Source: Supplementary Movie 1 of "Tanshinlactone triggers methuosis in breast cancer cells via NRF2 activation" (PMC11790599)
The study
The authors treat cultured human breast cancer cell lines, other cancer lines and normal cells with tanshinlactone, a compound from the herb Salvia miltiorrhiza, and test how it affects their growth, survival and morphology.

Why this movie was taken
It is part of the basic description of how treated cells look over time. The cells are ZR-75-1, an ER+ human breast cancer line, on a glass-bottom dish at 37°C and 5% CO2. According to the methods, time-lapse images are phase contrast with a 40× objective on a DeltaVision live-cell system. Single grey panel, no fluorescent marker, no untreated control shown. The printed clock runs from 0 to about 5 h over 101 frames, so about 3 min apart. The dose for this movie, and how long after adding the compound the clock starts, are not stated; related still images used 6.32 µM. The meaning of the printed "W=-50" is not given. Scale bar 25 µm.

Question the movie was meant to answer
Does the appearance of the cells change during tanshinlactone treatment, and if so how and when?

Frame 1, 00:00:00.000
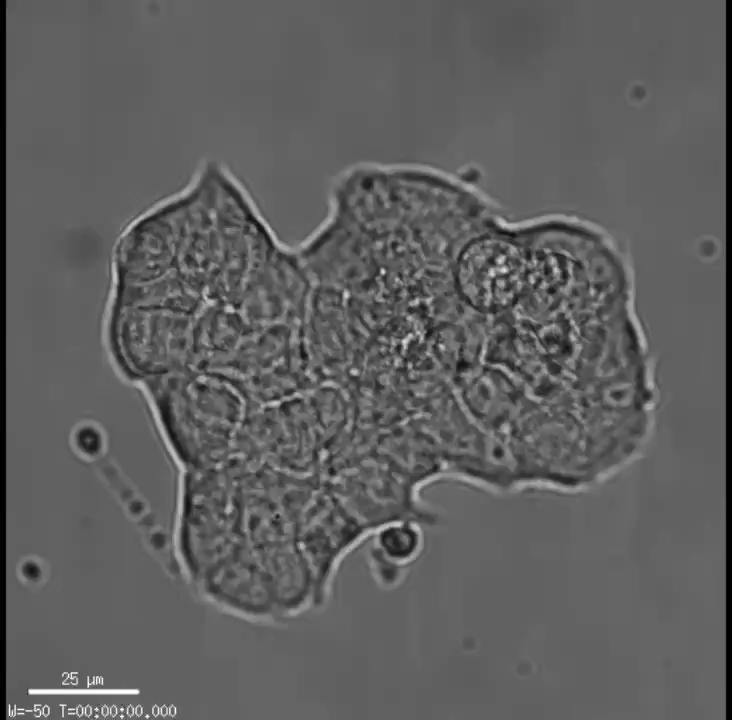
ZR-75-1 cells are ER+ breast carcinoma cells that keep much of their luminal epithelial character. In culture such cells normally grow as cohesive islands, held together by E-cadherin junctions and spread on the dish by integrin adhesions and cortical actin. Each cell also constantly takes up membrane and fluid, sorts it through endosomes and lysosomes, and balances water and ions to hold its volume. The experiment asks whether tanshinlactone upsets any of this: shrinkage and blebbing would suggest apoptosis, swelling and rupture would suggest lytic death, and accumulating clear vacuoles would point to disturbed endocytic or organelle membranes.

At clock zero the island, roughly 120 µm across and probably a dozen or more cells, is spread and intact. Its outer border is smooth and continuous, and neighbours meet along tight seams with rounded nuclei faintly visible. Cytoplasm is mostly finely granular, without widespread large clear vacuoles. One region is already different: a sharply outlined, granule-filled sphere about 16 µm wide sits beside coarse granular material, perhaps a rounded or engulfed cell, or a large vacuole. A few small ring-like profiles nearby could be early vacuoles. Because treatment may have begun before the clock, this is a starting point rather than a proven untreated baseline.

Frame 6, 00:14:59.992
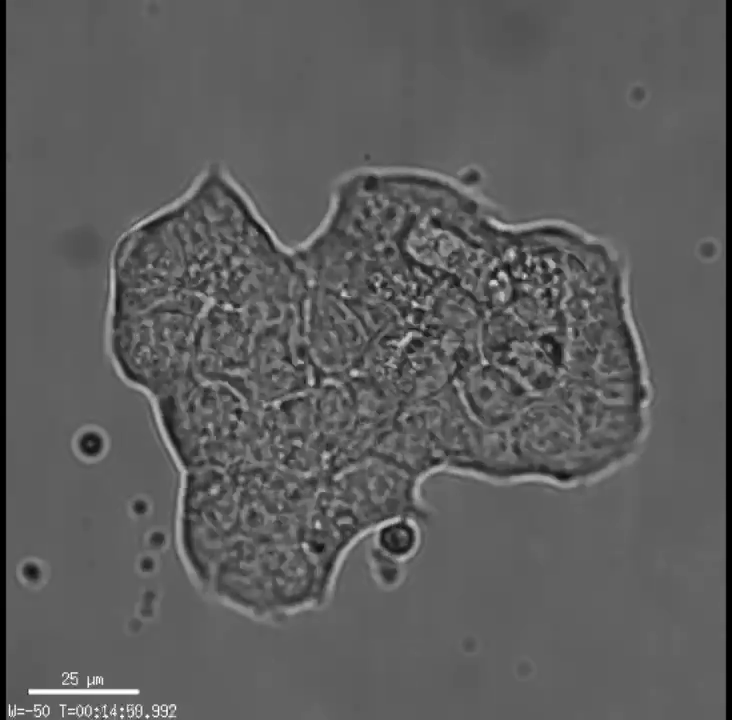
Within the first 15 minutes one granule-filled body in the island deforms or moves, while the cells' cytoplasm, junctions and attachment to the dish change little. A few more small round vesicle-like profiles may have appeared in the lower lobe, but most cells are no more granular than at clock zero, so widespread vacuolation is not yet evident. Any early ones could be swelling endosomes, lysosomes or other organelles, although a slight focus change could also make existing granules stand out.

The granule-filled sphere is no longer round or in place. An elongated granular body now lies a short way along the island's upper margin, perhaps the same structure displaced and squeezed between neighbours. If so, it is more likely a deformable cell or engulfed cell than a rigid vacuole, but the clock jumps straight to 15 minutes, so its path was not captured. Coarse vesicles remain where it sat. The border stays smooth, with no blebbing or rupture and only slight narrowing of the island's footprint, so no cell shows obvious death.

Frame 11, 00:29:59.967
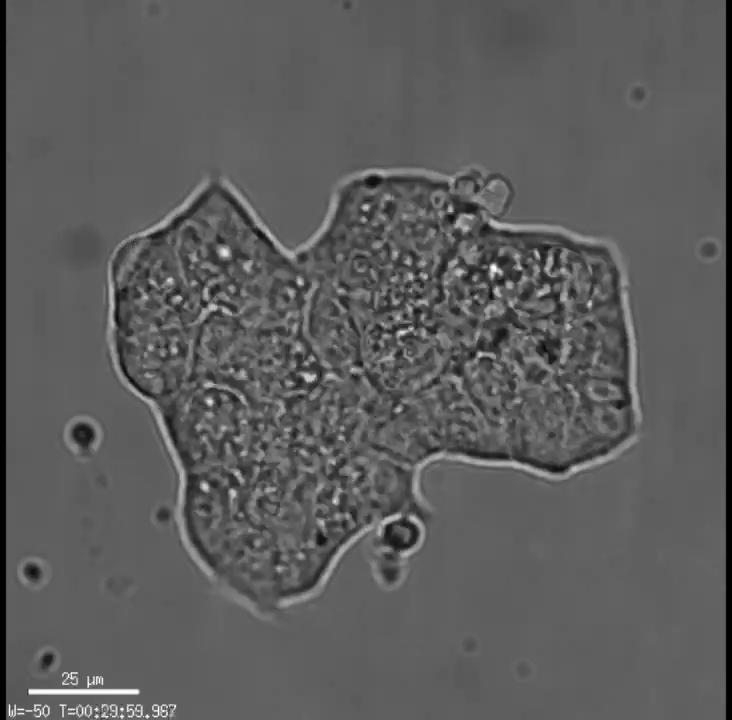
The island's cells are becoming more heavily vesiculated, and one spot on the margin now carries blebs or extruded material. Refractile vesicles and coarse granules, patchy at 15 minutes, now fill most cells and obscure many nuclei and seams. That spread makes a focus change alone less likely and fits swelling endosomes, lysosomes or other organelles, though without a marker their identity is a guess.

The elongated granular body is gone from inside the upper margin. At the adjacent notch, a cluster of pale, rounded protrusions up to about 7 µm wide sits over bright vesicles. The island may have squeezed out a dying or engulfed cell, as epithelia commonly do, or a marginal cell may be blebbing locally. The clock jumps straight to 30 minutes, so the transition is unseen.

Elsewhere the border stays continuous, with its far side slightly pulled in and straighter, suggesting sustained cortical tension. The island neither collapses nor ruptures, so widespread death is not evident.

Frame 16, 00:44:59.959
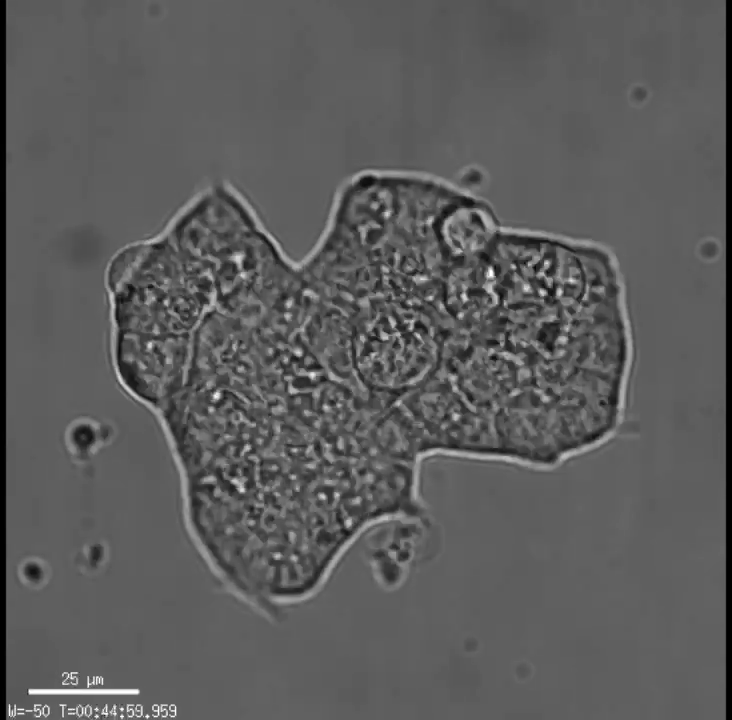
Individual cells in the island are now rounding and blebbing, while the sheet stays attached, and a small body stuck to its edge has lost its barrier. On the shoulder opposite the notch, a marginal cell pushes out a smooth, nearly organelle-free bulge, with a line resembling the former edge across its base. This fits a pressure-driven bleb, where membrane lifts off a weakened or contracting actin cortex.

In the bay between the lower lobe and its neighbour, a dense round body about 8 µm wide, bright-rimmed until 30 minutes, is now loose granules beside a faint, thin-walled bubble. Loss of the dense contents that made its rim fits lysis, though this may be a fragment or already dead cell rather than an island member.

At the notch, the pale cluster has given way to a sphere about 12 µm wide set into the margin, which weakens my suggestion of completed extrusion. Mid-island, a faint outline has sharpened into a coarsely granular body about 19 µm across, probably a rounding or engulfed cell, though a large vacuole or focus change is possible. The island's footprint has shrunk by roughly a tenth since clock zero. The order of these changes is unknown.

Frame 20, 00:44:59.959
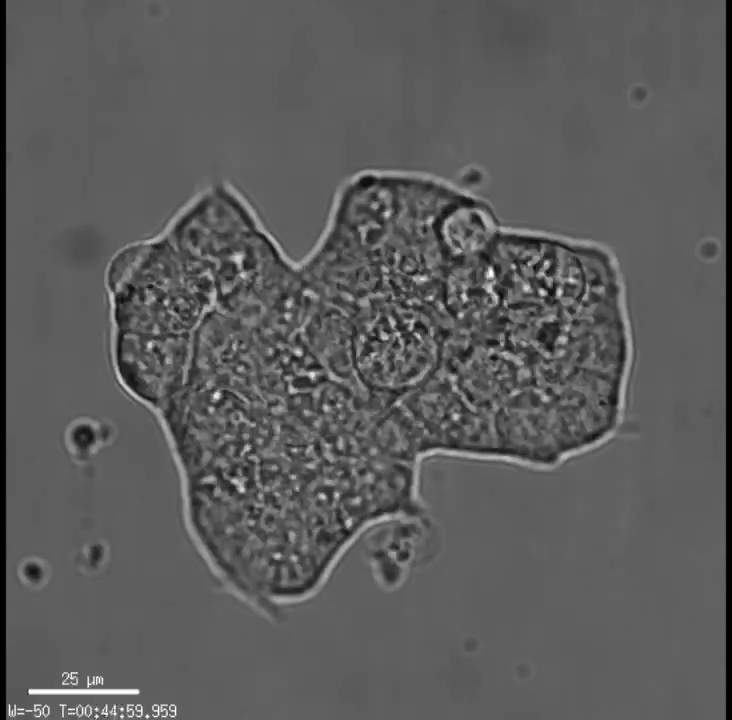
No biological time passes here. The clock stays at 44:59.959 and the cells are unchanged down to individual vesicles, so this is the same moment held on screen. In living cells, granules jostle and blebs typically grow and retract within a minute or two, so the perfect stillness comes from the recording and does not show that the cells have stabilised or that their motility has stopped.

The hold also limits my last note. I described cells as rounding and blebbing, but one time point cannot show whether the clear marginal bulge is expanding or retracting, or whether the granular mid-island body is a rounding cell, an engulfed cell or a large vacuole. The next new time point should help: a bleb would probably have retracted or refilled with organelles, while a lasting clear bulge would suggest the cortex there has failed to reassemble.

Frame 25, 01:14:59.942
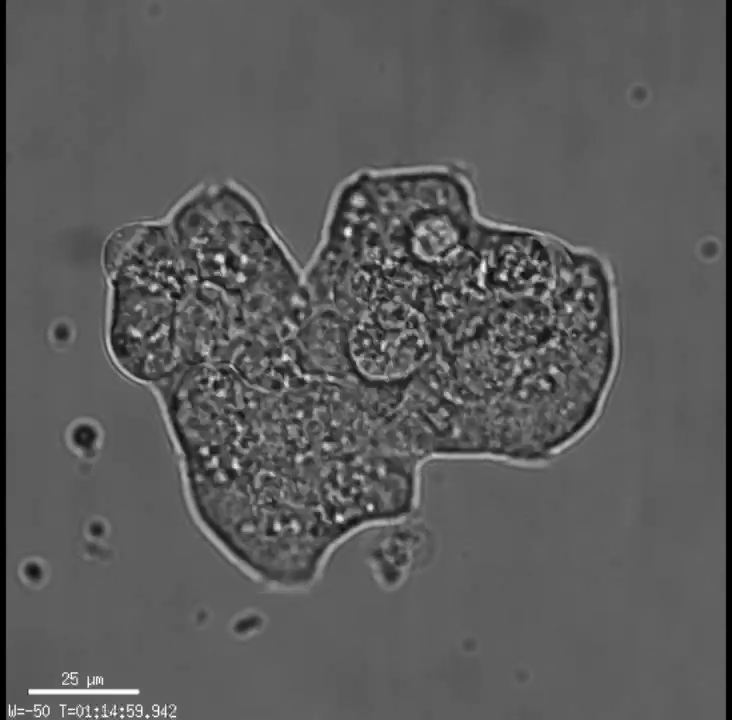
The island's cells are pulling in and rounding against one another while staying attached: its footprint is now about 15% smaller than at clock zero. Angular outer corners have smoothed and the thin strand at the far tip has gone, consistent with retracting edge adhesions under cortical tension. Arched boundaries now stand out between several cells, as if they are doming up.

The clear marginal bulge persisted at one hour and now contains vesicles, with the former edge across its base lost. Organelles have entered it, which argues against a permanently failed cortex, although a bleb lasting this long is unusually stable. The sphere beside the notch has moved about 7 µm inward, and the margin has closed outside it. That counts against my extrusion idea and favours a rounded cell being engulfed or covered by neighbours. The granular mid-island body lengthened, then rounded again with a sharper rim, so it is deformable, probably a cell rather than a vacuole.

Vesicles look coarser and stand out more across most cells, but no cell of the island itself has ruptured. The burst-looking body at its edge keeps its granules and faint bubble.

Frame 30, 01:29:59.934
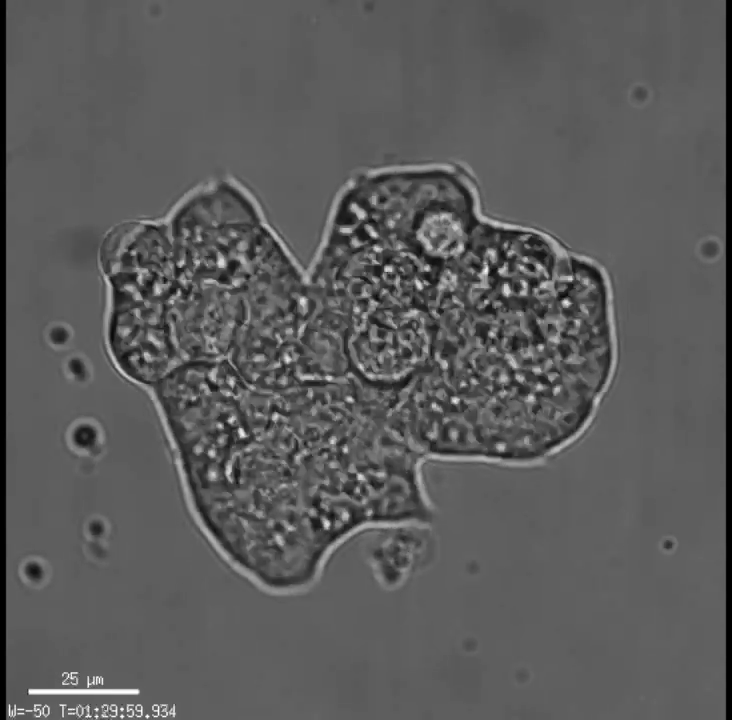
The cells' membranes and edges are still remodelling, but the island is not progressively rounding up. Arched seams in the lobe bearing the marginal bulge have become straighter and more angular, while the outline barely shrinks and one corner draws out to a point beside the loose debris. My "doming up" reading now looks too strong; junction tension probably fluctuates instead.

The marginal bulge again has a clear outer crescent, with a line separating it from the vesicle-filled cytoplasm. That fits a fresh bleb at the same site, where the membrane detaches from a weak cortex again, rather than one bleb persisting. A smaller clear pocket has widened on the opposite shoulder.

Coarse vesicles now reach formerly fine-grained cytoplasm near the edge of that side's lobe, consistent with continuing organelle swelling or redistribution, though focus may contribute. The sphere and the mid-island granular body largely hold position, so further engulfment is not evident. No cell ruptures, but the intervening steps were not captured.

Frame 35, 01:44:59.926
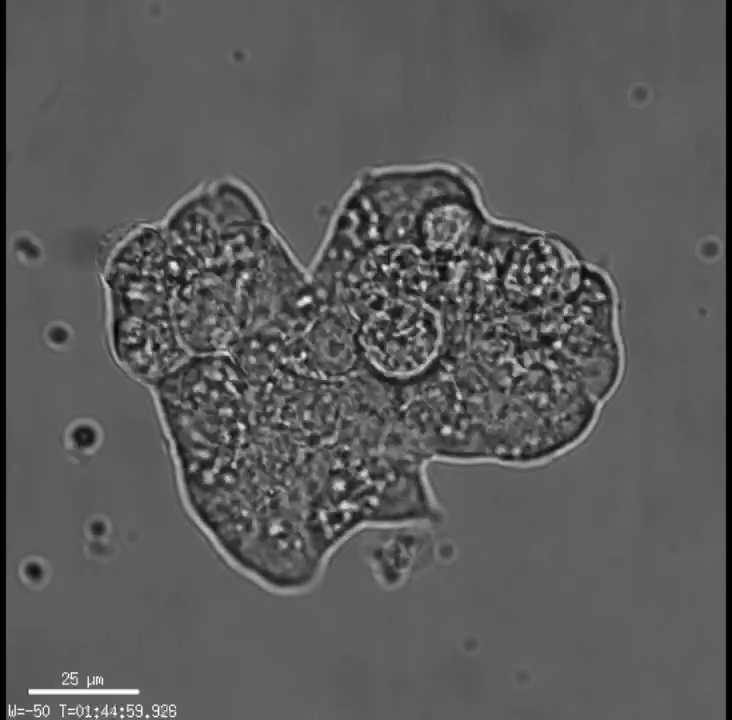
Cells within the island are rounding up individually while the sheet around them stays spread and attached. The mid-island granular body now has a nearly complete, sharp rim about 18 µm across. On the shoulder with the small clear pocket, coarse vesicles that were loosely grouped now sit inside a second round outline about 15 µm wide. Cortical actomyosin tension and weakened grip on neighbours or dish could produce this, but cell-in-cell engulfment or a shift in focal plane could give similar rims.

The marginal bulge has lost its clear crescent: the firm edge now follows its former base, with only a faint outline outside. The bleb has probably retracted or deflated as cortex re-formed beneath it. The lobe bearing the new round body has a more scalloped edge, suggesting uneven cortical tension.

The notch sphere has moved slightly back toward the margin, so my case for progressive engulfment is weaker. Vesicles remain widespread, without rupture; the order of these changes was not captured.

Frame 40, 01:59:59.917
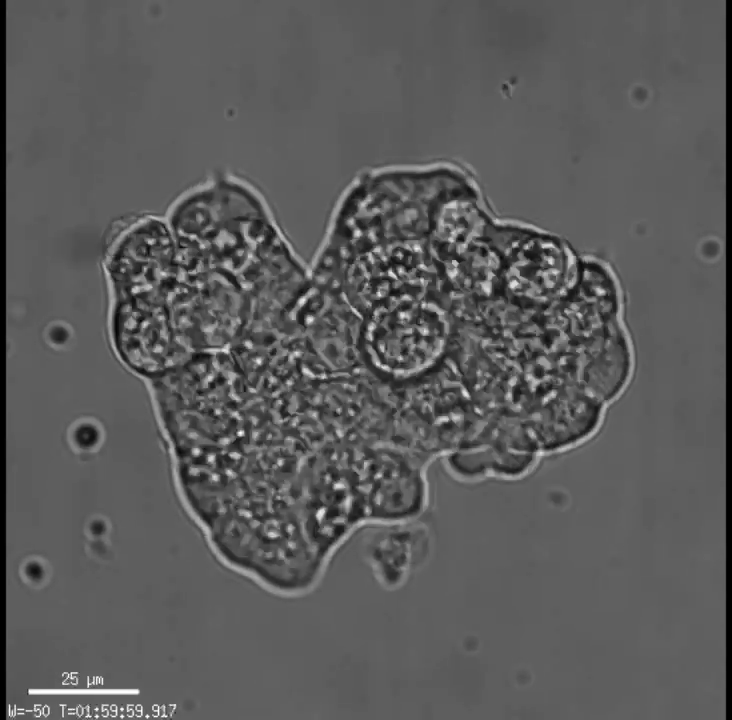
Cells are rounding in more places and the cortex has given way at a new site. On the formerly smooth lower margin of the lobe with the second round body, two joined, nearly organelle-free bulges about 20 µm across together now project up to 6 µm, with the old edge still crossing their base. That fits pressure-driven blebbing, where actomyosin contraction pushes cytosol under membrane detached from its cortex; a spreading lamella would probably look thinner and flatter.

The second round body has gained a nearly complete rim, making a simple regrouping of vesicles less likely. A smaller granular round outline has appeared between it and the notch sphere, and a cell at the opposite lobe's outer edge is more sharply rounded. The drawn-out corner by the debris has blunted, consistent with lost adhesion or higher tension.

My doubt about progressive rounding was too strong: it is spreading cell by cell, though engulfment remains possible. No rupture is visible, and the order within these 15 minutes was not captured.

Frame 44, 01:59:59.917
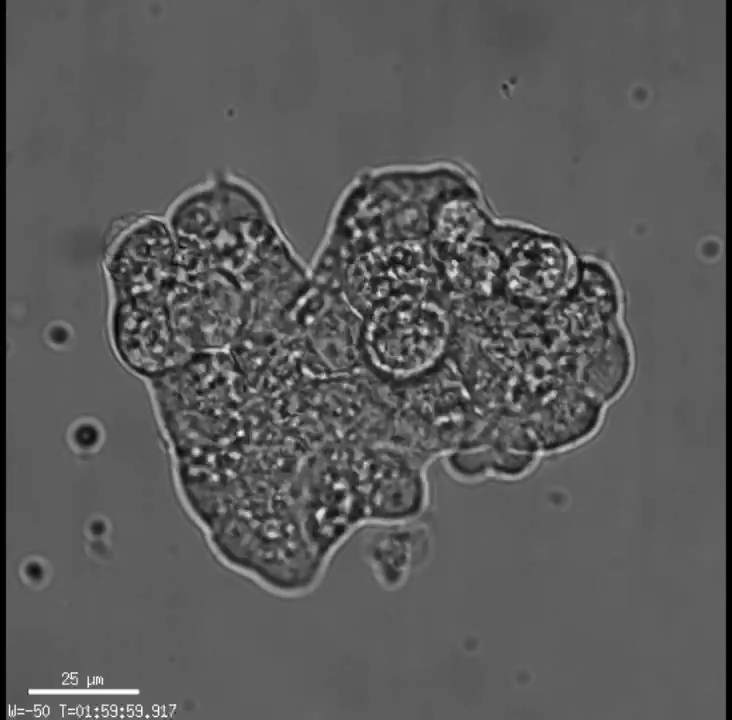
No biological time passes for the cells here: the clock stays at 01:59:59.917, and the vesicles, round bodies and paired marginal bulges all keep the same shape and place. The stillness is a held image, so it does not show that blebbing has stopped, organelles have stalled or the island has settled.

My last note was too firm in saying that the cortex had given way at the new site. One time point shows two clear bulges beyond a line resembling the old edge, but not whether they are growing, stable or retracting. If they are blebs, actin and myosin would probably reassemble under the membrane and pull them back or let organelles enter. Bulges that stay clear and keep enlarging would instead point to a cortex that cannot repair itself. Likewise, the rimmed granular bodies could still be rounded cells or cells inside neighbours.

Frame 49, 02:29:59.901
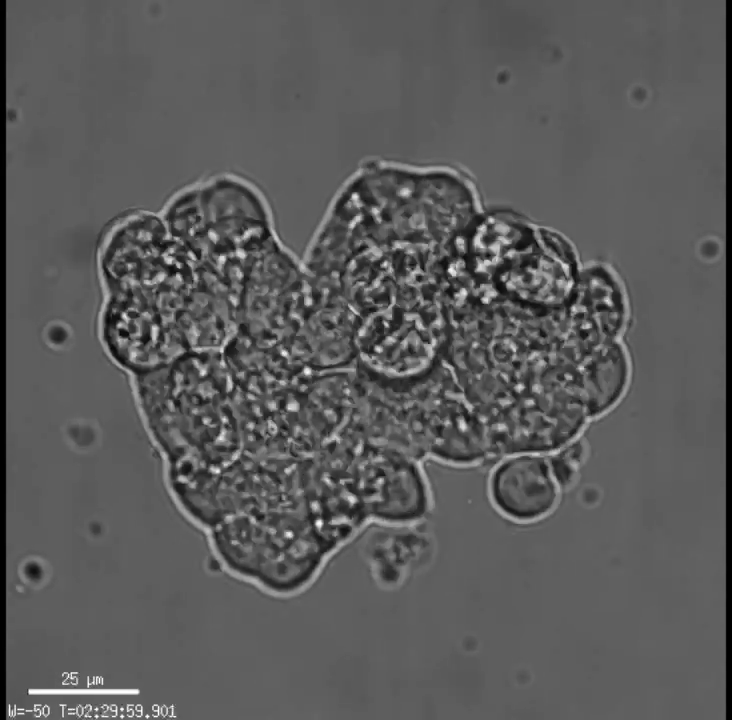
The cells now push out membrane that they do not pull back, and the island is spreading again. On the lower margin, the paired clear bulges have given way by 2 h 15 min to one larger bulge with a row of small blebs beside it, and by 2 h 30 min to an organelle-poor sphere about 15 µm wide, touching the island at a narrow base. The cell edge runs continuous behind it. Cortex probably reassembled across the base rather than inside the bleb, pinching it towards release, so my either-or of retraction or failed repair was too simple. Whether cytoplasm still connects them is unclear.

Even without this sphere, the island's footprint is about 10% larger than at 1 h 15 min, although its cells look rounder and its edge more scalloped. Rounding alone should shrink it, so the cells are probably gaining volume, though outward blebbing may contribute.

On the opposite shoulder, the notch sphere became a bright, knobbly mass by 2 h 15 min. At 2 h 30 min a similar mass lies about 12 µm away against the flattened second round body; it may be the same one. The older marginal bulge has refilled with vesicles. Neighbours remain joined, and no island cell has visibly ruptured.

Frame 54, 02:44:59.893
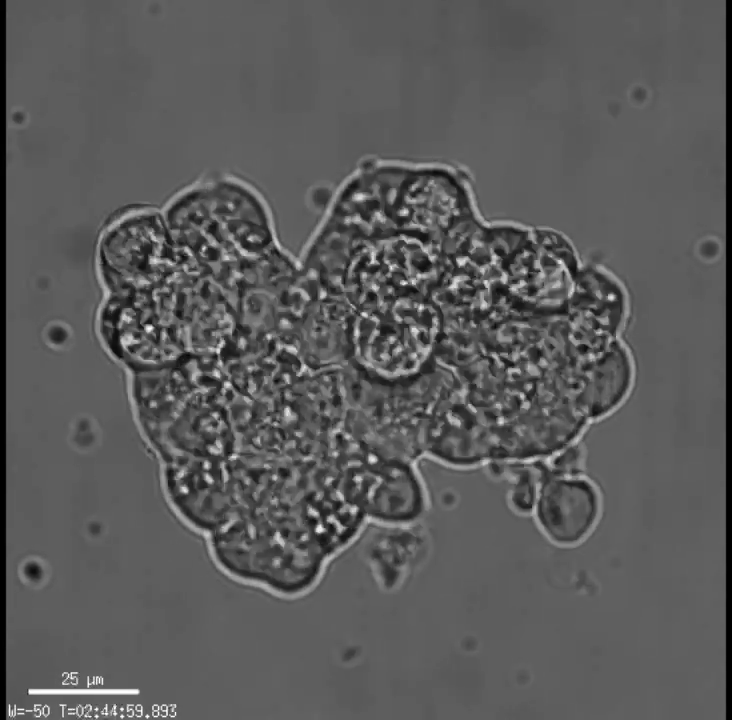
The lower-margin cell has all but shed its bleb, and rounding has spread to more of the island. The clear sphere has shifted about 11 µm, mostly along the margin, and a gap of roughly 5 µm with small blebs or fragments now separates it from a closed, smooth edge. It is drawn into an egg shape but is not clearly smaller. That strengthens the pinching-off reading: resealed membrane and cortex would let the cell lose cytoplasm without bursting, though a thin tether could remain.

Above the mid-island granular body, a looser cluster of vesicles now has its own rounded rim, making two spheres pressed together, and a third granular outline about 13 µm wide has appeared near the upper margin. Cortical contraction of separate cells probably explains these, though cell-in-cell structures remain possible.

The bright, knobbly mass and its oval neighbour have lost contrast and sharp edges among coarse vesicles. Spreading, breakdown or a focus shift could all do this, and the third outline could even be the knobbly mass moved back. Vesicles have also filled clear cytoplasm in the opposite lobe, but the cells stay joined.

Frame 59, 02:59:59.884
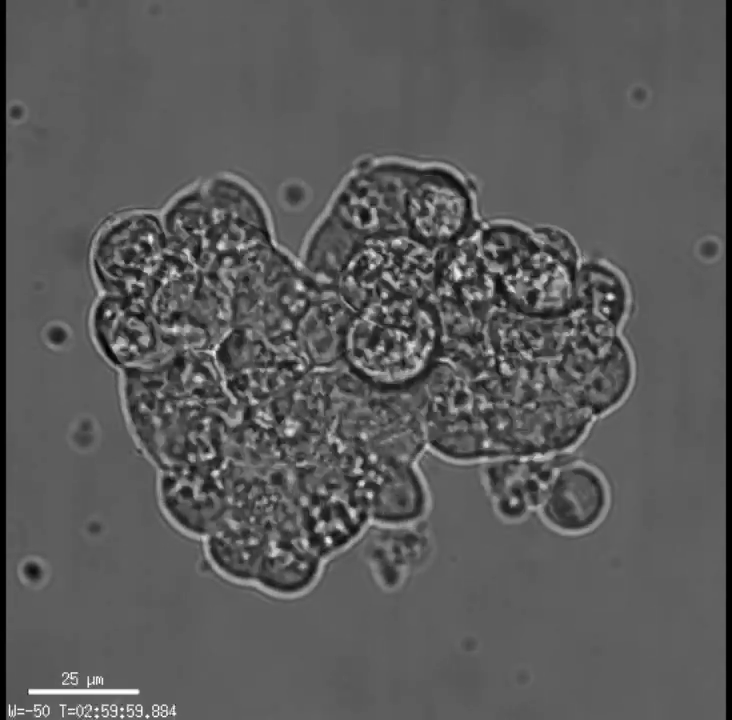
The cells keep rounding, and their contacts are now loosening without letting go. The lower mid-island body and the granular body near the upper margin have gained complete, heavy rims, about 20 and 14 µm across. This fits stronger cortical tension and thicker, rounder cells, though cell-in-cell structures or a focus shift could look similar.

In the opposite lobe, two outer cells bulge more separately, and a bright branching seam has opened deeper in, meeting at what looks like a three-cell corner. Contracting neighbours are probably straining their adhesions there; the seam could also be a fold between thickening cells.

On the far shoulder, the oval body is sharply bounded again, so breakdown, which I listed for its loss of contrast, now looks less likely. The nearly shed bleb has not drifted farther away: it lies slightly nearer the island beside a tighter cluster of small blebs or fragments, consistent with a remaining tether or sticking. No rupture is visible.

